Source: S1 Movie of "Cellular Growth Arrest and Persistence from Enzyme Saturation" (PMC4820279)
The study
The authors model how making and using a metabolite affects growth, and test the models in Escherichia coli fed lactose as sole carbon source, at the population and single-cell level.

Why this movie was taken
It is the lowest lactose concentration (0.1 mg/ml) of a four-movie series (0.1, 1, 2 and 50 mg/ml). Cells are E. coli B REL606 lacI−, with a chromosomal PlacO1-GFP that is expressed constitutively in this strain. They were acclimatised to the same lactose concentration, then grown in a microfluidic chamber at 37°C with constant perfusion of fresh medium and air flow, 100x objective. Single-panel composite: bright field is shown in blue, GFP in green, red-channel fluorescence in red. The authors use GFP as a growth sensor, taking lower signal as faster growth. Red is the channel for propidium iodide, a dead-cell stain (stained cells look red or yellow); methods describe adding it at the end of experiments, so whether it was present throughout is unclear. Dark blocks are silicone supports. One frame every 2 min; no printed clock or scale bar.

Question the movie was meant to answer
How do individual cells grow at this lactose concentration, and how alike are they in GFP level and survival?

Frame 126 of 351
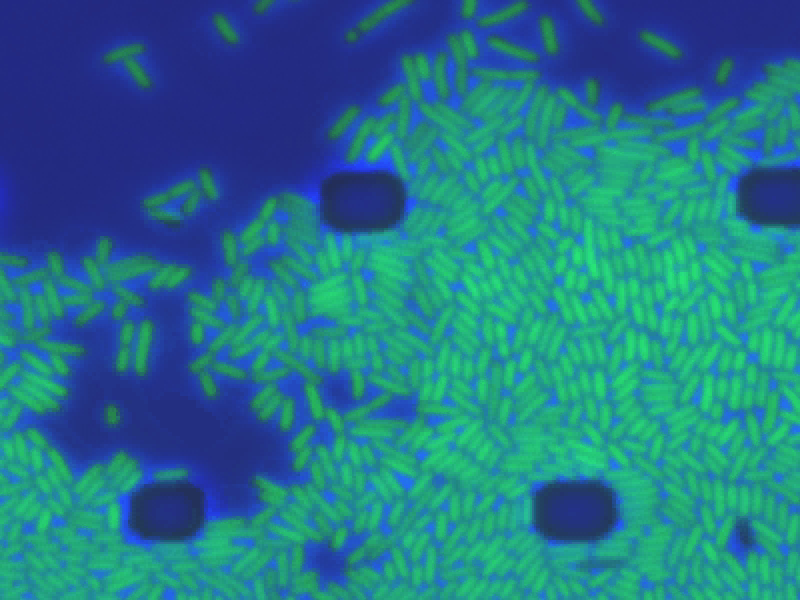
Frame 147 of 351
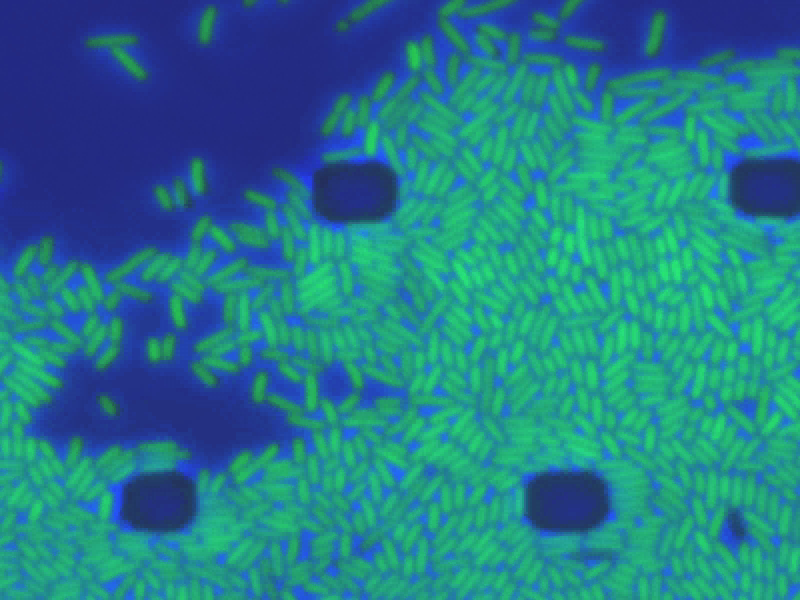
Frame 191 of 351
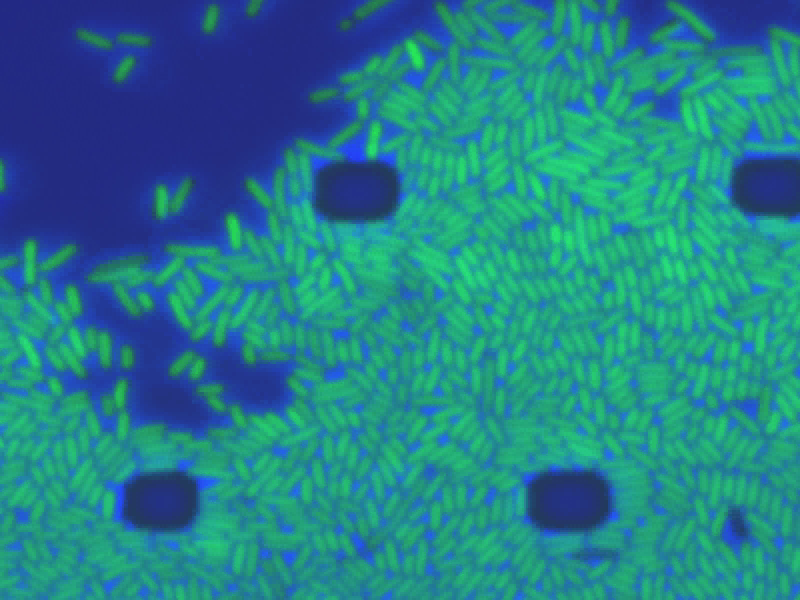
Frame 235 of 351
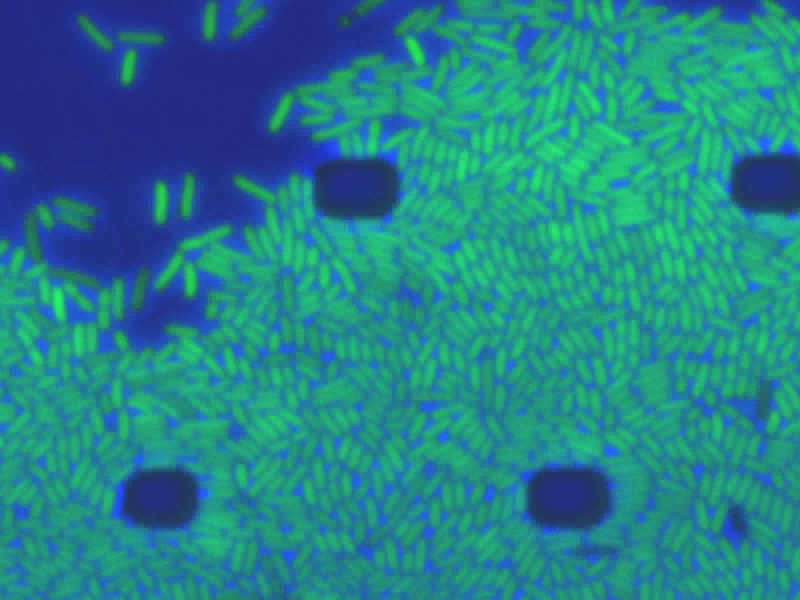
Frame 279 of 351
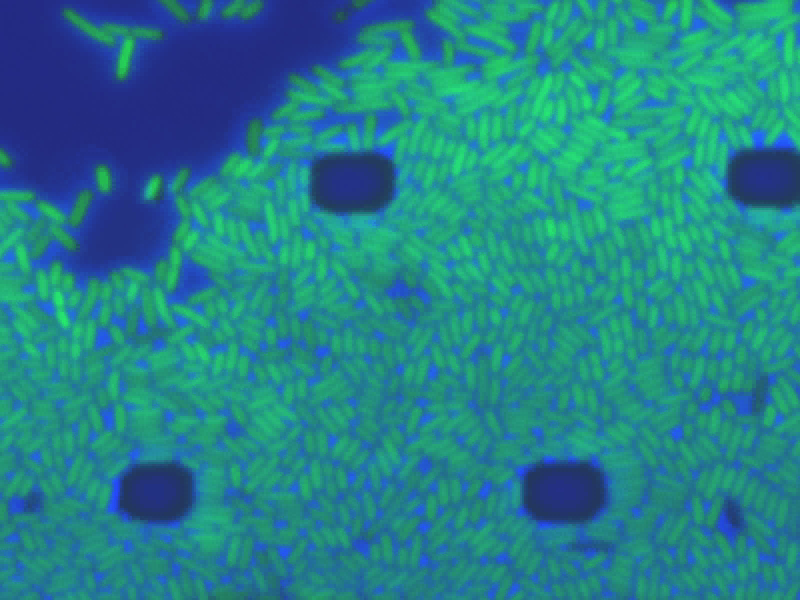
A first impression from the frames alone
GFP pattern inverts: a dimming zone spreads through the packed colony while isolated cells brighten. Seen: until about frame 100 the packed interior is brighter than the edge and open-medium cells. Later the lowest cells dim first (evident by about frame 171). The dim zone then occupies most of the lower half, while cells between the upper supports and isolated rods stay bright or brighten. The interior rearranges little, so dilution by growth is a poor explanation, and brightening isolated cells argue against general bleaching. Established: GFP chromophore maturation needs oxygen, and acid lowers the signal of many GFP variants. Inference: a zone of low oxygen, low pH or halted protein synthesis may expand toward the open edge as the colony thickens. The 'low GFP means fast growth' readout would then reverse its meaning inside the colony.

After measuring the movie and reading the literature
Stalled bacteria deep in a colony dim
In one movie at the lowest sugar level, bacteria deep in the packed colony had nearly stopped expanding yet lost about a third of their green signal over 7.7 hours, so low green there cannot be read as fast growth; why they dim was not tested.

What cannot be answered comes first: no movie carries a bleaching control, an oxygen or pH sensor, or a clean recovery step. Why the cells dim is inference.

Bacteria were fed scarce lactose in a shallow chamber, and a constitutive GFP served as a growth gauge: dim means fast, because growth dilutes the protein. The first reader saw the packed interior dim late while cells nearer open medium did not.

That pattern is real, in one movie. The deep colony begins as the brightest region and ends as the dimmest. The boundary moves about 240 pixels towards open medium between frames 170 and 331, and followed patches agree. Bright-field measures are steady, so focus or thinning is not the cause. The upper cells also begin to dim late. Isolated rods are brighter after frame 130 than before, but only one or two were measured per frame, with no steady later rise.

The key measurement is expansion. In the deep zone 102 patches changed area by 0.4% in 7.7 hours (interval -1 to +2%), after growing near 5% per hour before frame 81. Signal above background fell 33-35%; dilution would need about 50% expansion. Low GFP there marks stalled cells. This is narrower than a rule: the middle zone (26 patches) was still expanding slowly as it dimmed, so dilution may supply part of its loss.

Of three other movies, one also dims: at 50 mg/ml the packed field nearly stalls and loses signal, evenly and without a front, and its growth windows are not perfectly ordered. Packed cells at 1 mg/ml keep growing and do not dim. At 2 mg/ml there is no overall dimming, though one early window showed no expansion and rising green, and the upper half fell slightly in two windows.

My best explanation, about even odds, is that poorly supplied cells make less new fluorescent GFP while old GFP is lost slowly, perhaps by repeated light. The rising relative loss rate does not fit simple bleaching. The final medium switch gave no selective recovery in this movie, but green rose sharply in two others, so a reversible effect of oxygen or acidity stays open.

In the passages and Fig 3 that I opened, the source paper does not report this; it calls the fluorescence uniform here and infers uniform growth. The nearest work, PMC9093743, already shows stalled interiors where the growth-expression relation fails; PMC6037777 shows GFP misreporting under oxygen gradients. What is left is a falling signal without dilution: a modest new case and a caution.

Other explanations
1. Dilution by growth: a 35% loss needs about 50% expansion; 0.4% measured in the deep zone (102 patches). Rejected there (<4%), barring growth out of the plane. In the middle zone it may account for up to about 40% of the loss.
2. Lamp, focus or fixed shading: bright-field measures steady, upper cells brighten meanwhile. <3% for the spatial pattern.
3. Bleaching alone: cannot give a depth-dependent onset unless production also differs. As the loss term in stalled cells it is plausible and untested.
4. Low oxygen blocking chromophore maturation: known in E. coli biofilms and compatible with S4. Does not by itself make mature GFP fade. No sensor; air was supplied. About 25-30% as the driver of lower production.
5. Acid quenching of mature GFP: after the dye-medium switch S1 stopped falling and rose slightly in both zones (dim 128.9 to 130.5, bright 165.2 to 167.2), with red up about 3 in both. No selective recovery, but red bleed and slow exchange make this weak. S2 packed cells rose 25-31 (background 8-10, red 4-5) and S3 19-32 (red 2); S4 rose under 1. A fast signal change with medium is thus possible in two movies, and keeps a reversible effect alive. About 20%.
6. Death: about 10 dye-stained cells at frame 351, about 7 of them in the lower, dim part, counted by eye. Too few among the many cells there to cause a zone-wide change. <5%.

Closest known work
NEAREST: PMC9093743 (opened). E. coli in microfluidic traps fed from one edge: growing cells near the opening, a sharp boundary, a dormant interior, and a negative growth-expression relation that fails at extremely low growth, where reporter levels stay low. Left as new: signal falling over time in the stalled zone without dilution, with a constitutive chromosomal GFP in E. coli B on lactose. That paper describes levels as kept and saw no strong bleaching.
PMC6037777 (opened): E. coli biofilms under flow; GFP saturates and follows a measured oxygen gradient. Differs: growth continued, and single-cell signal fell by dilution.
PMC6624017 (opened): yeast monolayers with nutrient gradients and a non-growing depth.
PMC10623331 (abstract in a check only, not opened): GFP unsuitable for anaerobic P. aeruginosa.

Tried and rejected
- Blue-threshold pillar finding found nothing; a single late template failed in early frames; chained template matching agreed for two pillars within 0-3 px.
- Growth in the open upper zone: 13 patches, -21%, poor tracks, not used. So "brighter upper cells grow faster" is not claimed.
- Automatic tracking of the lone rod returned nothing.
- "Arrest always precedes dimming" was dropped: supported in the deep zone only; the middle zone and S4's second window do not fit.
- Dye-medium switch as a recovery test: not selective in S1; large unexplained rises in S2 and S3.
- Not run, no calls left: division counts in the deep zone, growth versus onset at finer depth, an S4 depth profile.

